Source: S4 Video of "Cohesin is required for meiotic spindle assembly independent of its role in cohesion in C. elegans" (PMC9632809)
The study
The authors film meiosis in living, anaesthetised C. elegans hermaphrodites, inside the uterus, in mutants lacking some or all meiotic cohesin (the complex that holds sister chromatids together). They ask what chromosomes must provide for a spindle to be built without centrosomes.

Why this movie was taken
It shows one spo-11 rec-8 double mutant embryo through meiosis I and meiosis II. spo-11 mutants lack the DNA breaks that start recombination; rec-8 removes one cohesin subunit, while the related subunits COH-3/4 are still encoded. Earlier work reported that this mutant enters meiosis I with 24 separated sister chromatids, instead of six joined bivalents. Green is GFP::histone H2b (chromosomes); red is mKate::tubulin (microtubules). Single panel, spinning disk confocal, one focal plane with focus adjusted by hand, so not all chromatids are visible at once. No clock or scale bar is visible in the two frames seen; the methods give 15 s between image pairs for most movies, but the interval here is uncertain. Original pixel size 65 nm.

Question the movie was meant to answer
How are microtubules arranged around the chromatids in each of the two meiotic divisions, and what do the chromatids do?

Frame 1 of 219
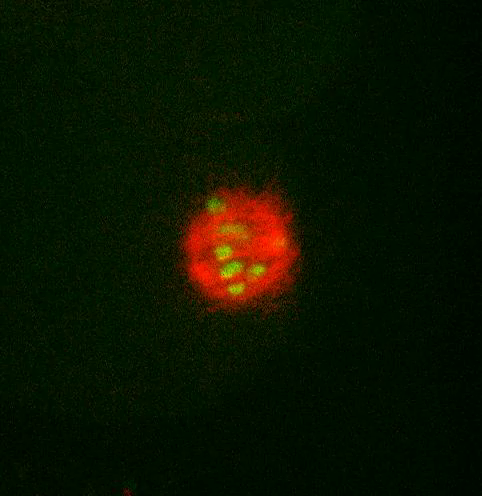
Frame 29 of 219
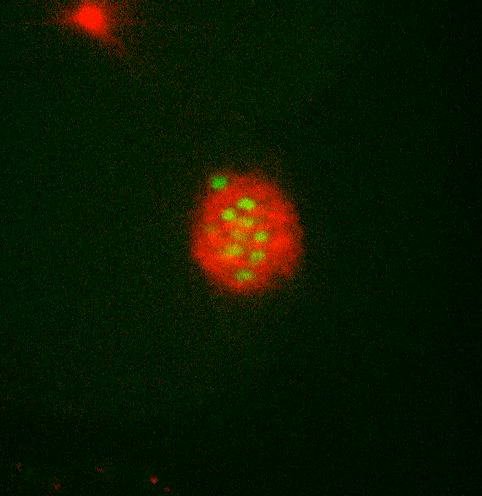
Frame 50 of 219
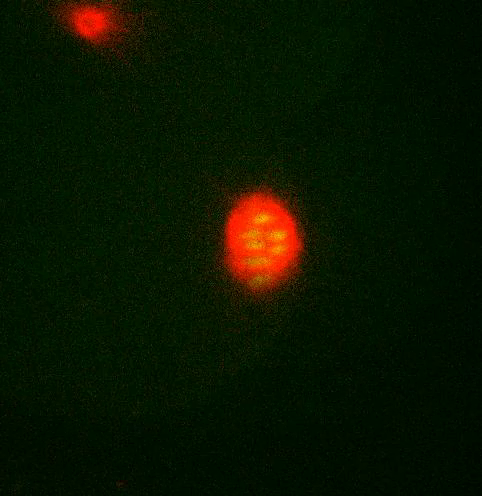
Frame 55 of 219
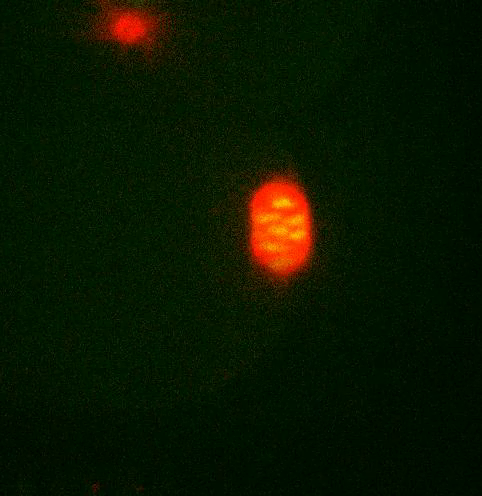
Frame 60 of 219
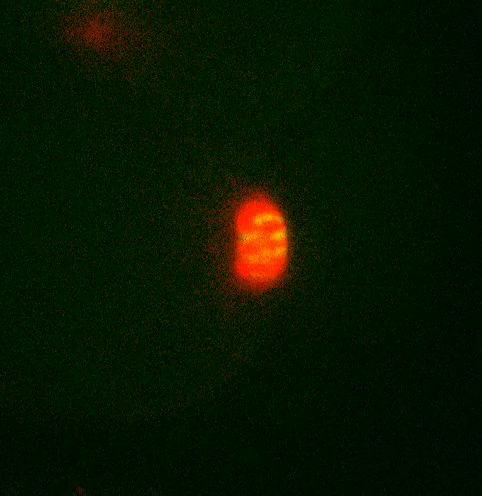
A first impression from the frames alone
One cytoplasm builds a bipolar first spindle but a second microtubule mass without visible poles. Seen: in meiosis I the chromosomes share one direction, the spindle shortens along it and two groups separate. From frame 105 microtubules again surround dispersed chromatids, but no lasting axis, midzone or second set appears. Known from the background and earlier work: COH-3/4 is still present in this mutant although sisters are reported apart. Inference: because the same egg had just made a working spindle, loss of something on the chromosomes at anaphase I, such as COH-3/4, explains the change better than a general cytoplasmic defect. It would also mean that bipolarity needs chromatin-bound cohesin and not paired sisters. A change in cytoplasmic state between divisions is an alternative.

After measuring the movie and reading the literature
Egg's second spindle forms without poles
In this one filmed worm egg, whose chromosome copies are reported to be already separate, the first division builds a working two-ended spindle but the second builds a shapeless microtubule cloud that shrinks without separating chromosomes; the source paper reports the same in 13 of 13 embryos and links it to cohesin leaving the chromosomes after the first division.

What is untested comes first. This movie carries no cohesin label, shows one embryo in one plane, and nobody in the parts I read kept COH-3/4 on the chromosomes through anaphase I to see whether a second bipolar spindle returns. The movie shows what happens, not why.

A C. elegans oocyte builds two spindles in succession without centrosomes. In this spo-11 rec-8 embryo the first spindle works: fibres run in one direction, it shortens along that direction, and two chromatin sets separate across a midzone. Microtubules then gather again around scattered chromatids as a rounded cloud, which shrinks; the chromatids clump and one pronucleus swells.

Fibre order falls from 0.49 to 0.14. It exceeds 0.3 in 43 of 44 first-metaphase frames and in 0 of 37 second-division frames. Display gain jumps at frame 105 and noise triples, but adding matching noise to the first spindle leaves order at 0.41. Chromosome bodies are more aligned in the first division (0.73 against 0.40, near chance), though in only about half the frames.

The control strain is ordered in both divisions, rec-8 only in the first, and the quadruple cohesin mutant in neither, one embryo each. These comparisons, more than the single egg, argue against a general change of cytoplasm. An end-on view could mimic disorder: the control loses order for runs of 9-10 frames. Here the run is 34 frames, and the paper's pole marker is dispersed in 8/8 second spindles.

Some measurements cut the other way. Frames 106-112 hint at a weak persistent axis. Order also fails in shortened or separating control spindles, so it is valid only in metaphase.

The paper reports all of this, citing this video: 13/13 embryos. SMC-1 drops from 1.41 to 1.04 between divisions, and depleting it makes 14/16 first spindles apolar. Aurora B follows COH-3/4 in metaphase I and is dim in metaphase II. Yet 5/12 triple mutants start a bipolar spindle, and fewer than half of oocyte chromatids are bright for Aurora B, so "requires" is too strong for chromatin-bound cohesin on every chromatid.

The first reader rediscovered the paper's main result. A hollow chromatid ring looked new, but the control movie shows it too. Nothing remains as new.

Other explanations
1. End-on view of a bipolar MII spindle (0.03). For: one plane; control order also falls below 0.25 for a run of 9 frames in MI and 10 in shortened MII, probably rotation; a chromatid ring appears at frames 134-147. Against: the low-order run here is 34 frames (36 of 37), against 1 of 56 frames in unshortened control MII; no second DNA set; GFP::MEI-1 apolar in 8/8 MII spindles of this genotype. I could not test it in depth: no z-stack in the movie.
2. General MII cytoplasm change (0.05). For: division differs within one egg. Against: control MII ordered and quadruple MI disordered; SMC-1 depletion disrupts MI. A change that acts only together with cohesin loss is not excluded.
3. Chromatin amount or number (0.03). For: MII has about half the DNA. Against: 24 chromatids are apolar in the quadruple mutant MI, 10/10, and control MII is bipolar with 6 univalents, 12 chromatids.
4. Gain, noise, bleaching or phototoxicity (0.02). For: gain jump and weak late signal. Against: noise-matched test; 13/13 embryos. Phototoxicity was not tested here.
5. Another chromatid-bound factor lost at anaphase I (0.07). Not excluded, since nobody in the parts read restored cohesin in MII.

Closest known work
Nearest: PMC9632809 (source, opened): same movie, observation and explanation. Nothing is left as new.
PMC4174578 (passages opened): sisters apart in 90% of spo-11 rec-8 diakinesis nuclei with near-normal COH-3/4 loading; passages read do not report live MII spindles.
PMC10497282 (passages opened): REC-8, not COH-3, holds sisters at metaphase I; passages read do not address bipolarity.
PMC8629431 (mouse, passages opened): MI versus MII chromosome behaviour follows the spindle-chromosome complex, not cytoplasm; about kinetochore orientation and cohesin protection, not poles.
PMC5827026 (search opening only): haspin and Aurora B recruitment in worm oocytes.

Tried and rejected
First segmentation lost the spindle in three movies, so its late areas are discarded. The DNA two-mass index could not tell rings from two masses. DNA spread ratio does not separate the divisions (1.83 MI, 1.86 MII). Raw aspect ratios at frames 105-113 and near 128 are inflated by the polar body. Order is unusable in small or saturated spindles: rec-8 anaphase I gives 0.08 and control anaphase II 0.12 although the control is separating, so only unshortened metaphases are compared. The hollow-ring lead was tested and dropped. Bright round bodies outside the egg at frames 187-219 are probably autofluorescent granules; not proven.

